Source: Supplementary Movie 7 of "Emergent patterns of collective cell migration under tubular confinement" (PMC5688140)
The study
The authors let sheets of epithelial cells crawl into straight, fibronectin-coated circular channels (microtubes, 25-250 µm in diameter, about 1 mm long) moulded in transparent PDMS, and film them to test how confinement and curvature affect the way the cells move and organise.

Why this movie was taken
It belongs to the experiments on the role of cell-cell junctions. The cells are MDCK (dog kidney epithelial) cells of a stable line in which α-catenin, a protein that transmits force at cell-cell junctions, is knocked down. They were seeded close to the tube opening. One panel, phase contrast, no fluorescent marker, so the image is a flat 2D projection of a round tube. The tube lies horizontally and is labelled 100 microns (its diameter). The printed clock (h:min) runs from 00:00 to 16:40 over 101 frames, i.e. about 10 min per frame. Scale bar 50 µm.

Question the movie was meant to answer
How do cells with reduced α-catenin move inside the tube over time, and how do they relate to their neighbours as they do so?

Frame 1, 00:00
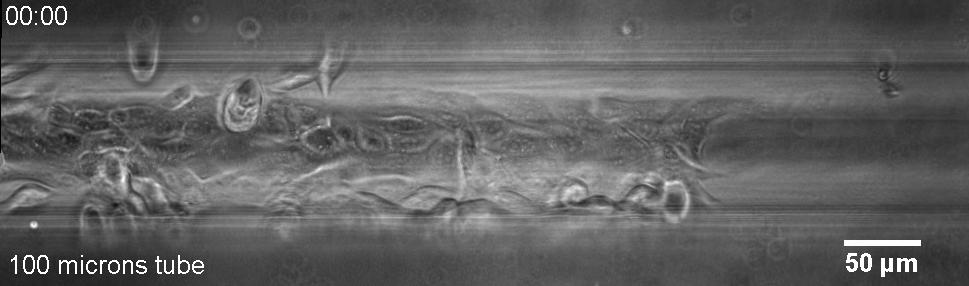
MDCK cells are kidney epithelial cells that normally crawl as a cohesive sheet. Integrins grip the fibronectin on the wall, actin-driven lamellipodia extend toward free surface, and E-cadherin junctions hold neighbours together. At those junctions, α-catenin links the cadherin-β-catenin complex to actin, so that one cell's pull reaches the next. It also helps cells to align their movement and, in other epithelia, to restrain protrusion on contact. Knocking it down tests whether advance along a tube needs this coupling, or whether cells guided only by the wall can make headway on their own.

At the start, the cells have already colonised several hundred micrometres of the tube, presumably from an opening behind them, and bare wall lies ahead. The population looks loosely organised rather than like a tight cobblestone: many cells are flat and drawn out along the tube axis, outlines are uneven, and a few rounded, refractile cells sit among them, perhaps dividing, poorly attached or dying. The foremost cells spread thin, tapering edges toward the open lumen, probably lamellipodia. Cells on the near and far walls overlap in this projection, so apparent contacts and gaps are uncertain, and one frame cannot show direction, speed or whether neighbours move together.

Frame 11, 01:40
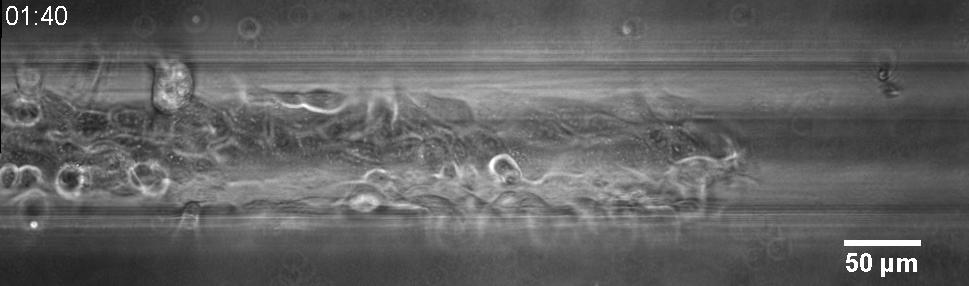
Cells with weakened α-catenin coupling still advance, but unevenly. On one flank a cell throws a thin process about 25 µm ahead of the rest at 00:10, then loses it by 00:40, probably because its tip adhesions failed. The other flank then leads: its cells push out pointed protrusions, broaden behind them, and gain roughly 20-25 µm, mostly in the first 50 minutes. Wall adhesion and protrusion therefore suffice for some headway. A ragged front alone does not implicate α-catenin, since unmodified MDCK fronts are ragged too.

Behind the front, movement is poorly matched. A large, granular rounded cell holds roughly in place, then after about 50 minutes travels some 50 µm back toward the presumed opening, while the front moves the other way. It may be loosely attached and carried or rolling rather than crawling. A spindly cell near it retracts and re-extends with little net advance.

Mid-sheet, a cell on the side wall rounds by 00:50, becomes two-lobed at 01:00 and is a separated pair by 01:10 that soon flattens, so it almost certainly divided. Other cells have rounded up, especially in the rear; division, detachment or death could each explain those.

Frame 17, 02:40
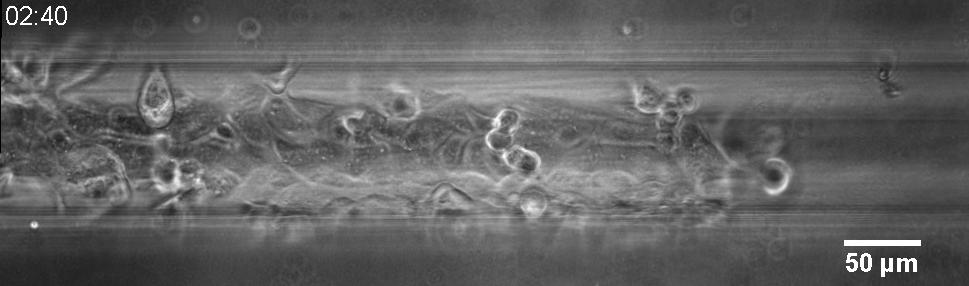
The front loosens rather than advancing as a sheet. A pointed protrusion reaches into the lumen between about 02:00 and 02:20. By 02:30 it is gone, and a small, blurred round cell sits just behind where it was, then shifts about 15 µm ahead by 02:40, so the protruding cell probably rounded up and let go of the wall. A neighbouring cell rounds too and moves about 25 µm ahead in 40 minutes; it may be drifting rather than crawling, although a thin edge of the sheet reaches toward it, perhaps a remaining tether. Weakened junctions would make such separation easier. The spread edge behind gains much less, and cells on one flank of it round into a cluster.

Attachment also recovers: near the rear, a rounded cell appears to flatten from 02:10 into a broad, fan-shaped lamella with its curved edge toward the front. Mid-sheet, one cell becomes two-lobed at 02:10 and a separating pair by 02:20, and a long-rounded cell becomes a doublet by 02:40, so both probably divided. Rounding therefore has several causes.

The large granular cell swings back and forth by about 20 µm with little net travel. Its teardrop neck at the side wall now favours tethering over rolling.

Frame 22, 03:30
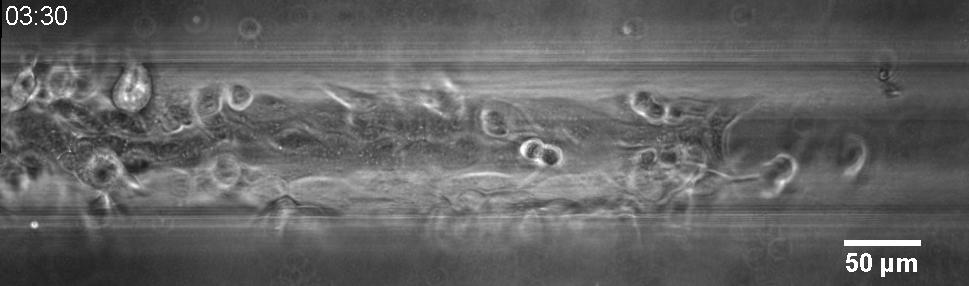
Individual cells separate from the front faster than the spread edge follows. A crescent-edged cell stands clear in the lumen by 03:10, roughly 25 µm or more beyond where a blurred cell lay ten minutes earlier, and then slows to about 7 µm per frame. It is most likely that blurred cell, which had been moving steadily ahead out of focus since it rounded up; I cannot tell whether it is crawling or being carried.

The earlier rounded leader resolves into two overlapping round bodies at 03:00-03:10, perhaps a division, yet they stay together and the pair holds position on a longer, sharper process, which now favours tethering over drifting. On one flank, from 03:10, cells spread forward behind a concave edge, probably an actin-supported arc between adhesions.

Spreading behind the front proves reversible: the fan-shaped lamella near the rear retracts into a compact cell with a narrow process. The granular cell's neck disappears, then reappears about 15 µm farther back, so a single fixed tether now looks unlikely; attachment to a moving neighbour or re-adhesion fits better. Mid-sheet, one doublet shifts forward about 10-15 µm still paired, so contacts can persist despite the knockdown.

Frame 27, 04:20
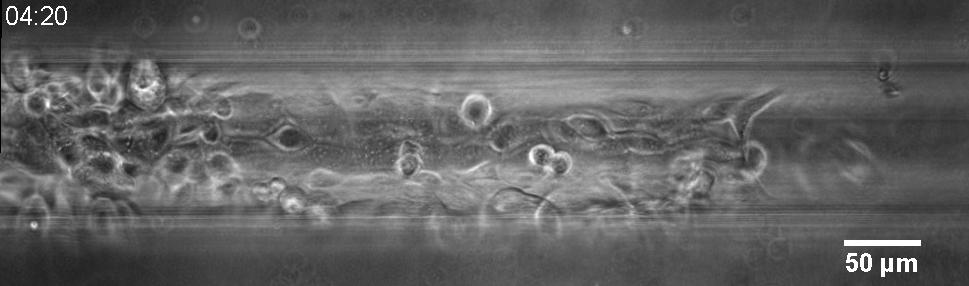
The front now closes back up. Between 03:30 and 03:50 the rounded leader travels some 15 µm back toward the sheet as its long process shortens and disappears, then holds still. This fits an attachment under tension that was reeled in, probably by actomyosin contraction. Meanwhile the concave-edged cell on the flank extends a pointed, fan-like protrusion along the wall and comes to lie against the leader, at least in projection. The detached crescent-edged cell makes no lasting headway and blurs as it leaves focus, so its earlier burst did not become sustained migration.

Mid-sheet, one cell rounds up from about 03:40 and is pinched into two lobes by 04:20, probably dividing. Another rounds on the flank and stays single, while the older doublet stays round and paired, drifting only about 6 µm. The rear fills with more rounded cells pressed together, which could reflect cells arriving from behind, divisions or loosened wall adhesion.

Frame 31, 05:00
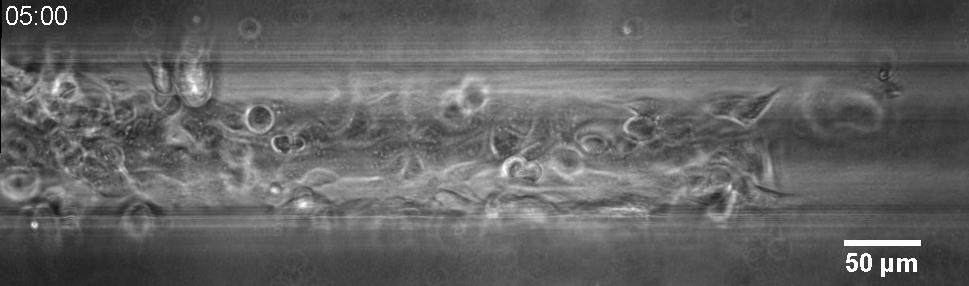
Cells keep rounding up and separating within the sheet, while the front changes its leading flank. The rounded leader spreads again and loses its compact outline by 05:00, regaining hold on the wall. Beside it, on the flank away from the pointed cell, a thin process lengthens by about 15 µm and becomes the farthest attached tip. The pointed cell stays spread on its own flank without lasting gain.

On one flank, the single rounded cell becomes a side-by-side pair by 04:40 and stays paired, which supports division. Two elongated cells also round and become lobed, but division or blebbing could explain those shapes. Near the rear, a flattened cell contracts into a sphere between 04:40 and 04:50, showing how quickly spreading can be lost.

The older mid-sheet doublet stays paired, slipping back about 15 µm, while a third, larger round cell appears beside it at 04:40 and has separated from it and lost focus by 05:00. The other cell I called probably dividing shows only one clear body from 04:30; that division remains unconfirmed.

The granular body shifts forward about 30 µm, mostly in the last ten minutes, after a skirt, probably lamellar, appears beside it. Adhesion and protrusion persist, but remain poorly coordinated.

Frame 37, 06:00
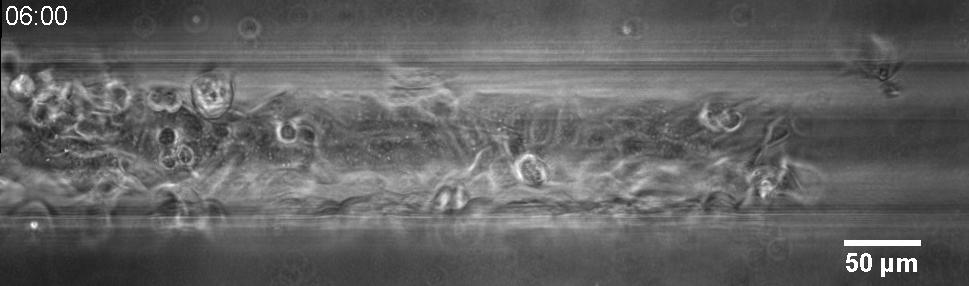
Division is now clearer, and the cells still complete it and regain wall adhesion with weakened α-catenin. The round cell ahead of the granular body becomes two-lobed by 05:10 and a distinct pair by 05:20. Those daughters then lose their rounded outlines and flatten by 06:00, so mitotic rounding and re-spreading take about an hour. Two more rounded cells nearby become doublets by 05:50, probably also divisions.

At the front, the pointed cell apparently retracts, rounds by 05:20 and becomes lobed by 05:50, perhaps dividing. That flank loses its leading protrusion, while the opposite flank spreads forward about 15-20 µm behind a broad lamella, so leadership passes between cells and the front stays ragged. The detached cell, still out of focus, moves about 30 µm farther and toward the wall before stopping beside the debris there; its separation therefore persists.

Mid-sheet, the old doublet gains a third lobe by 05:20-05:30. One lobe then fades from view, perhaps flattening, and the rest becomes a single compact granular body by 05:50, which looks more like injury, blebbing or clumping than division. The large granular body's neck shortens and it gains only about 10 µm.

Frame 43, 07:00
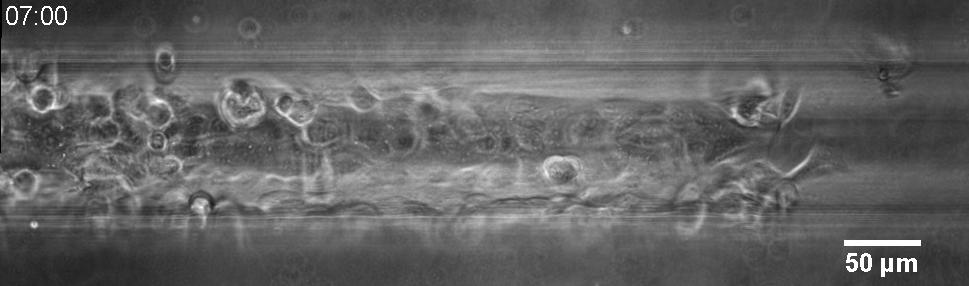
Rounded cells mostly regain wall adhesion this hour, but the sheet gains little ground. The doublet beside the granular body loses the cleft between its lobes by 06:10, flattens gradually and is gone by 07:00; another along the side wall vanishes by 06:20. Re-spreading daughters fit best, though I cannot follow each daughter separately. The rear still holds rounded cells, and one newly stands out on the side wall from 06:40.

At the front, the lobed cell, formerly the pointed leader, becomes a single body at 06:10 and a spindle by 06:20, so it was probably blebbing or re-spreading rather than dividing. It advances roughly 20 µm and meets a triangular neighbour by 06:40, at least in projection. Across the lumen, the broad lamella on the other flank shrinks back about 10 µm by 06:30; from 06:50 a new pointed protrusion grows out of that flank, so leadership keeps switching.

The mid-sheet granular body creeps forward about 20 µm, mainly after 06:30, whereas the large one moves in two jerks, becoming a teardrop during the second, as though pulled. The detached cell changes shape beside the debris without advancing.

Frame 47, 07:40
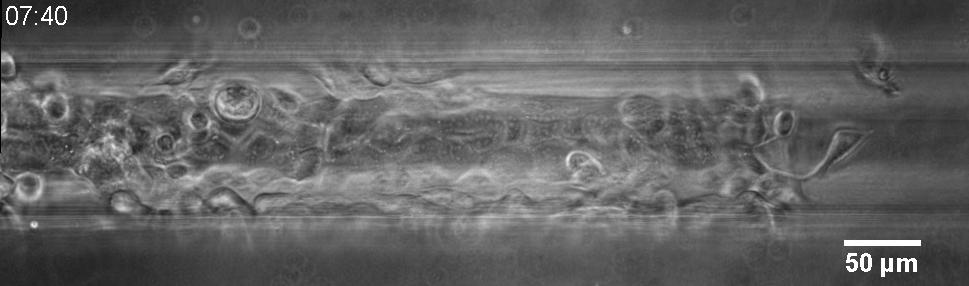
A single cell now carries the advance, pulling ahead while the leaders on the opposite flank let go. The pointed cell broadens into a fan, probably lamellipodial, and its tip gains about 20 µm. Behind it trails a thin, curved stalk, continuous with a concave arc that reaches back to the sheet, as though adhesions at each end hold the edge under actomyosin tension. Across the lumen, the spindle and its triangular neighbour still extend processes at 07:30; two rounded bodies occupy that area by 07:40, so their contact gave no lasting advance.

Behind the front, rounded cells regain wall adhesion. One on the side wall roughly doubles its width into a low dome, one on the opposite wall becomes a spindle, and the doublet beside the large granular body flattens. Near the rear, a cell rounds at 07:20, elongates, then gives way to a granular patch; division, blebbing or loss of focus could explain it. The large body becomes smoothly round without net travel.

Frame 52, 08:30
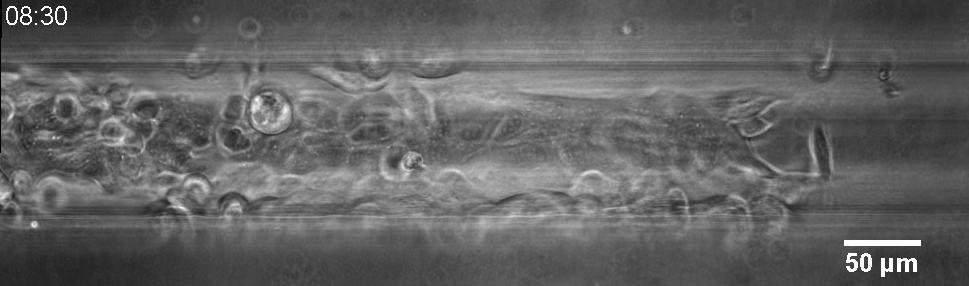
The front loses ground again because its lone leader cannot hold its protrusion. The cell keeps its forward tip almost in place until about 08:00, then collapses into a compact body by 08:10, giving up roughly 20 µm. By 08:20 it has re-elongated across the tube axis, still joined to the concave arc. Its forward adhesions probably failed while contractile tension in the stalk pulled it back. Across the lumen, cells re-extend a pointed process by 08:00-08:10, then withdraw it.

The detached cell, still out of focus, shifts some 25-30 µm back toward the sheet, so its separation may be reversible, though I cannot tell crawling from drift.

Behind the front, the side-wall dome narrows into a compact hump by 08:00, reversing its spreading. The mid-sheet granular body vanishes by 07:50, leaving faint granules beside a cell with an arched edge; it may have broken up, detached or been covered. A much smaller, lens-shaped refractile body about 110 µm rearward at 08:00 is probably another cell; it then rounds and turns granular against a neighbour. The large body advances about 20 µm while an adjacent cell rounds and then becomes angular, probably re-spreading.

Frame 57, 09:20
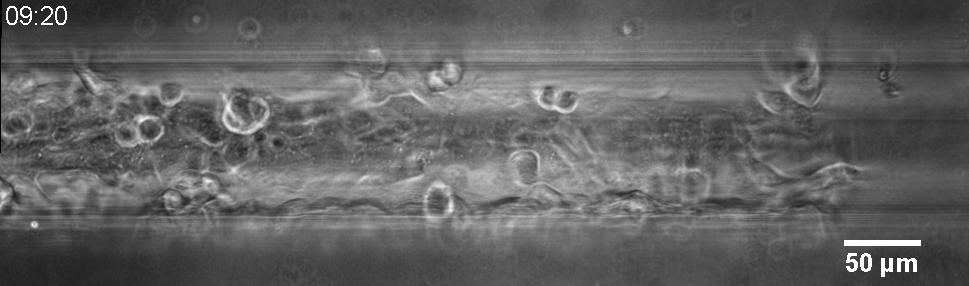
The leader changes sides, and a new protrusion restores some advance. The transverse leader tilts toward the opposite flank by 08:50 and is gone by 09:00, when a compact round body sits there. It probably released its hold near the arc and contracted toward adhesions on the far side. The round body then broadens into a bowl-like shape and overlaps the returning, out-of-focus detached cell, but contact is unproven. On the flank it left, a thin, pointed process extends from the arc and by 09:20 reaches about 20 µm beyond the former leader.

Proliferation continues despite weakened α-catenin. Along one side wall, a spread cell rounds by 08:50 and is two-lobed by 09:10; farther forward, another rounds by 09:00 and becomes a doublet by 09:20, both probably divisions. Two other newly rounded cells remain single.

The large body slips about 15 µm rearward and develops rounded internal compartments, suggesting vacuolation, degeneration or several cells together. Nearby, clustered round cells on the opposite wall partly flatten.

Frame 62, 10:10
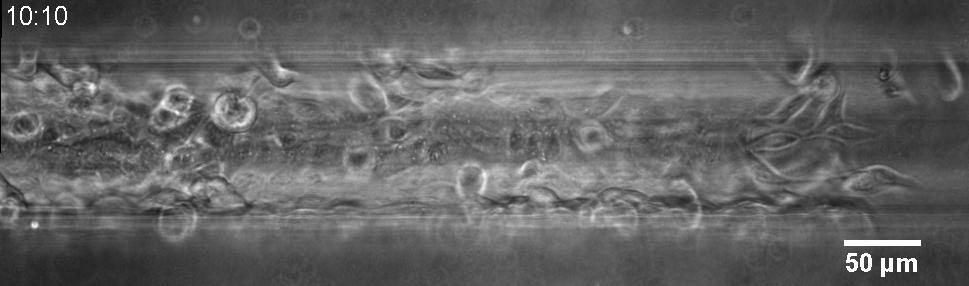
The front gains ground on both flanks, but through separate, elongated cells rather than a coherent edge. The new pointed leader reaches roughly 35-40 µm farther, mostly by 09:50, then slows as its body widens behind the tip, so forward adhesions probably now hold better than those of the earlier leader. Across the lumen, the bowl-shaped cell gives way to a star of thin processes by 09:40, and by 10:00 several spindly cells fan out there and between the flanks. Such splayed protrusions fit wall adhesion with weak neighbour alignment. A blurred crescent appears beyond the debris from 09:50; it could be the detached cell or another.

Both earlier doublets soon lose their rounded outlines, probably re-spreading. A previously single mid-sheet cell becomes two-lobed by 09:30 and flattens by 10:00, probably another division.

The large body loses its compartments by 09:40 and separates from its neck by 09:50. The neck persists as an angular body moving forward, probably a neighbouring cell that had been pulling it.

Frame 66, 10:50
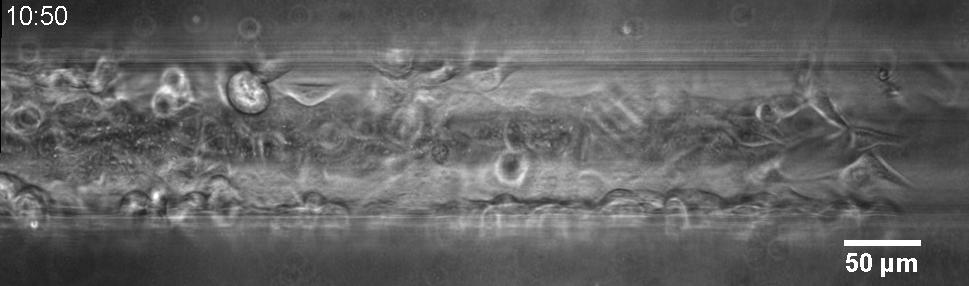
The front stalls again, with its spindly cells catching up rather than extending the lead. The flank leader's tip stays within a few micrometres of its former position while its body widens into a peaked, angular shape, probably under tension between adhesions. Between the flanks, a thin process gains about 20 µm, mostly by 10:30, and several processes meet in a star by 10:50. Two rounded bodies behind them at 10:40 leave one distinct, so division is unproven.

Farther back, rear side-wall cells lose spreading: a pointed forward edge retracts between 10:20 and 10:30, and neighbours bulge into separate domes, probably as contraction outweighs adhesion. Mid-sheet, a cell travels about 25 µm forward while still round, suggesting that neighbours carry it or that it drifts on a weak hold.

The large body's separation was incomplete: a thin strand persists. Its angular neighbour moves about 20 µm forward, mostly by 10:20; the body shifts only about 10 µm later, so their coupling is loose. The rounded pair behind it stays together without re-spreading.

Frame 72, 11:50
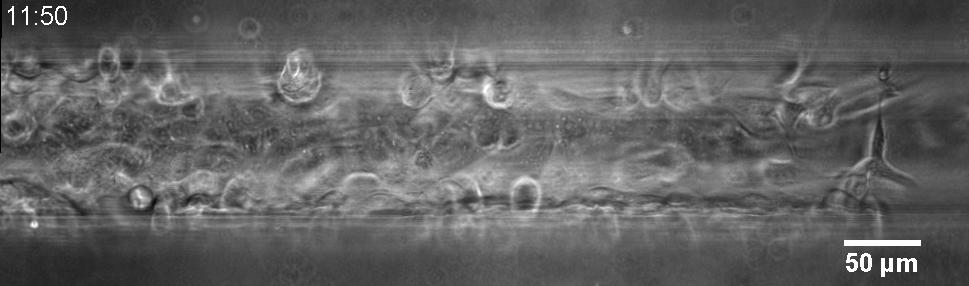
The leading cell now spends its effort turning across the tube rather than advancing along it. At 11:00 it still has a forward point, but by 11:10 that foot is gone, pulled back by almost 30 µm, and the cell stands transversely. A forward foot regrows from 11:30 and by 11:50 is back near the earlier lead. By then the cell is a tripod whose thin arm reaches across the tube to the wall debris, at least in projection. It probably follows adhesions around the curved wall, with weak neighbour coupling doing little to align it with the axis. The opposite star's forward process reaches as far as the leader at 11:00 and is lost by 11:10; a plump spindle takes its place, then elongated cells, one pointing forward by 11:50, so the front ends roughly level.

The large body jumps about 20 µm forward between 11:10 and 11:20, into its angular neighbour's position, as that cell disappears from view. This fits a sudden pull, though overlap hides the neighbour's fate. In the pair behind it, one cell becomes angular by 11:50, probably re-spreading at last. The mid-sheet round cell shifts toward the side wall without re-spreading, which favours weak attachment.

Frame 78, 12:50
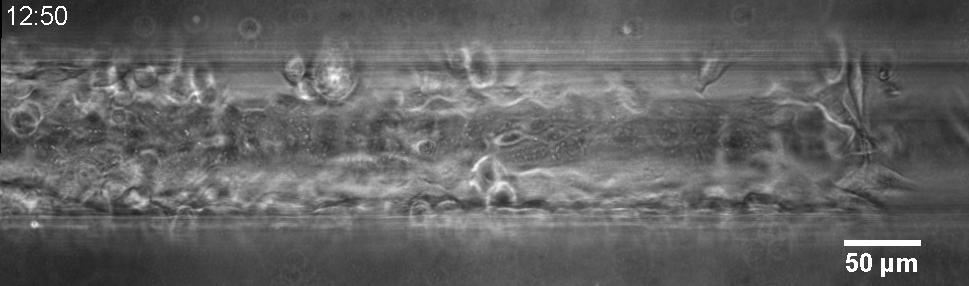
The front keeps rearranging its grip without advancing. Between 12:00 and 12:20, long curved processes from cells behind come to overlap the tripod cell. It loses its clean three-armed outline, and its forward foot pulls back before re-extending to about its former position by 12:50. Its transverse arm now lies some 10-15 µm behind the wall debris, and a curved edge runs from it to the opposite flank. Cells there may be pulling on one another, so weakened α-catenin need not abolish contact; it probably makes the pull poorly directed.

Division and re-spreading continue mid-sheet. A round flank cell looks two-lobed at 12:10 and spreads behind a scalloped edge by 12:20-12:30, probably daughters re-adhering. In the centre, one member of a doublet becomes a spindle roughly along the tube axis by 12:30. Near the opposite side wall, two rounded cells remain together.

The large body creeps about 20-25 µm forward, mainly after 12:20, and a smaller body emerges behind it, perhaps a neighbour or a fragment.

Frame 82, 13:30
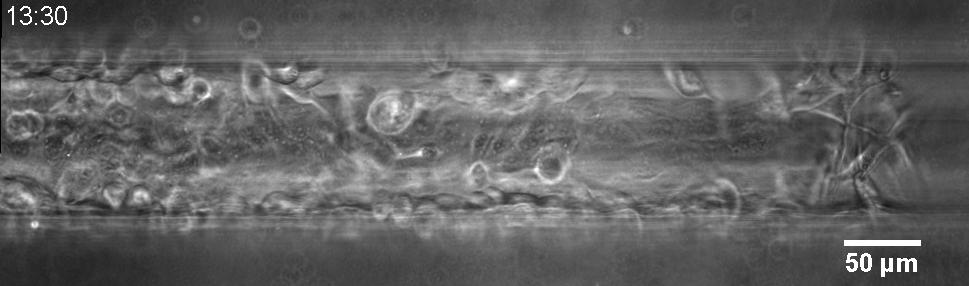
The front exchanges one long protrusion for a tangle of narrow cells, gaining essentially no ground. The forward foot persists through 13:10, then loses its long taper by 13:20. By 13:30 several thin processes cross between the flanks, one again reaching the wall debris. The cells probably still grip the wall but pull in different directions, although overlap in projection hides which processes actually touch.

Behind them, the large body leaves the side wall after 13:00. By 13:30 it has moved roughly 35 µm forward and 25 µm toward the tube midline, staying nearly spherical, while cells behind it stretch out. It could be carried around the curved wall or drifting in the lumen; its earlier neighbour need not be pulling it.

The mid-sheet round cell by that wall flattens, as does the opposite pair by 13:10. A round cell stands about 30 µm ahead of the pair's former site at 13:30, perhaps re-rounded or a different cell. Centrally, a compact cell holds its place while a bright process appears behind it, possibly linking it to a neighbour.

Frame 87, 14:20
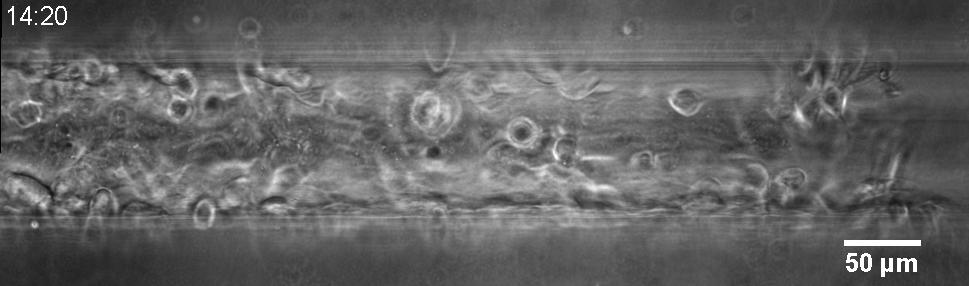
The tangle at the front splits into two groups along opposite flanks, and only one gains ground. The crossing processes persist in part until about 14:00, then clear from the midline. One group contracts into a compact cluster behind the wall debris, while the other extends a low process roughly 20-25 µm forward along its flank. The crossing cells probably lost their grip or were pulled toward stronger adhesions at either side, with too little coupling to keep them together.

The large body stays nearly still until 14:00, then moves about 25 µm forward in 20 minutes. The compact central cell beside it loses its bright process by 14:10 yet stays put as a dark, round body, so that process was not its only anchor, nor did the two cells move together.

Mid-sheet, the earlier rounded cells lose their outlines by 13:50-14:00, probably re-spreading, but another sharply round cell stands out at 14:20. Nearer the front, a wall-hugging elongated cell also rounds by 14:20 and shifts inward, so wall adhesion still turns over cell by cell.

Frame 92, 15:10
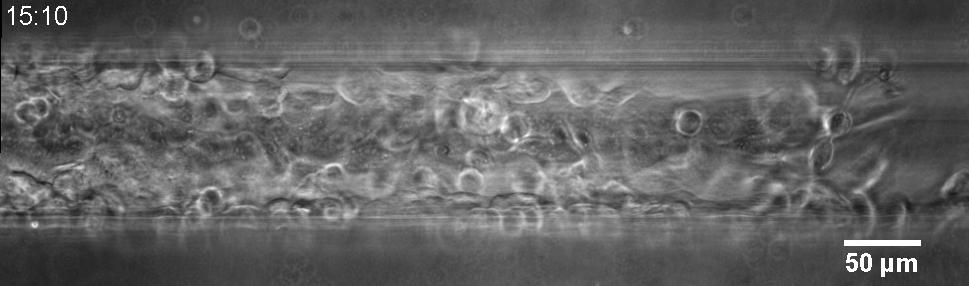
The front now stretches into a loose chain of single cells, and only the flank leader advances. That leader, a string of low domes along one flank, already reaches the edge of view by 14:40; gaps open between its domes by 15:00, so its cells are only loosely joined and its true lead is unknown. Across the lumen, one cell of the cluster behind the debris elongates toward the midline by 14:40. By 15:10 it forms a string with a rounder body, and a thin, blurred strand runs from there past the debris without visibly touching it. Contacts in the chain probably persist, though they pull mostly across the tube.

The large body stays put until 14:40, moves about 30 µm forward by 15:00, then stops beside a round cell. The compact dark cell stays near its old site but dwindles to a granular patch, from injury or loss of focus.

Rounding spreads mid-sheet: new round bodies appear along one flank by 15:00-15:10. The wall-hugging cell first flattens, then re-rounds by 14:50, showing its adhesion is reversible. Near the rear, an angular cell becomes a persistent doublet, probably dividing.

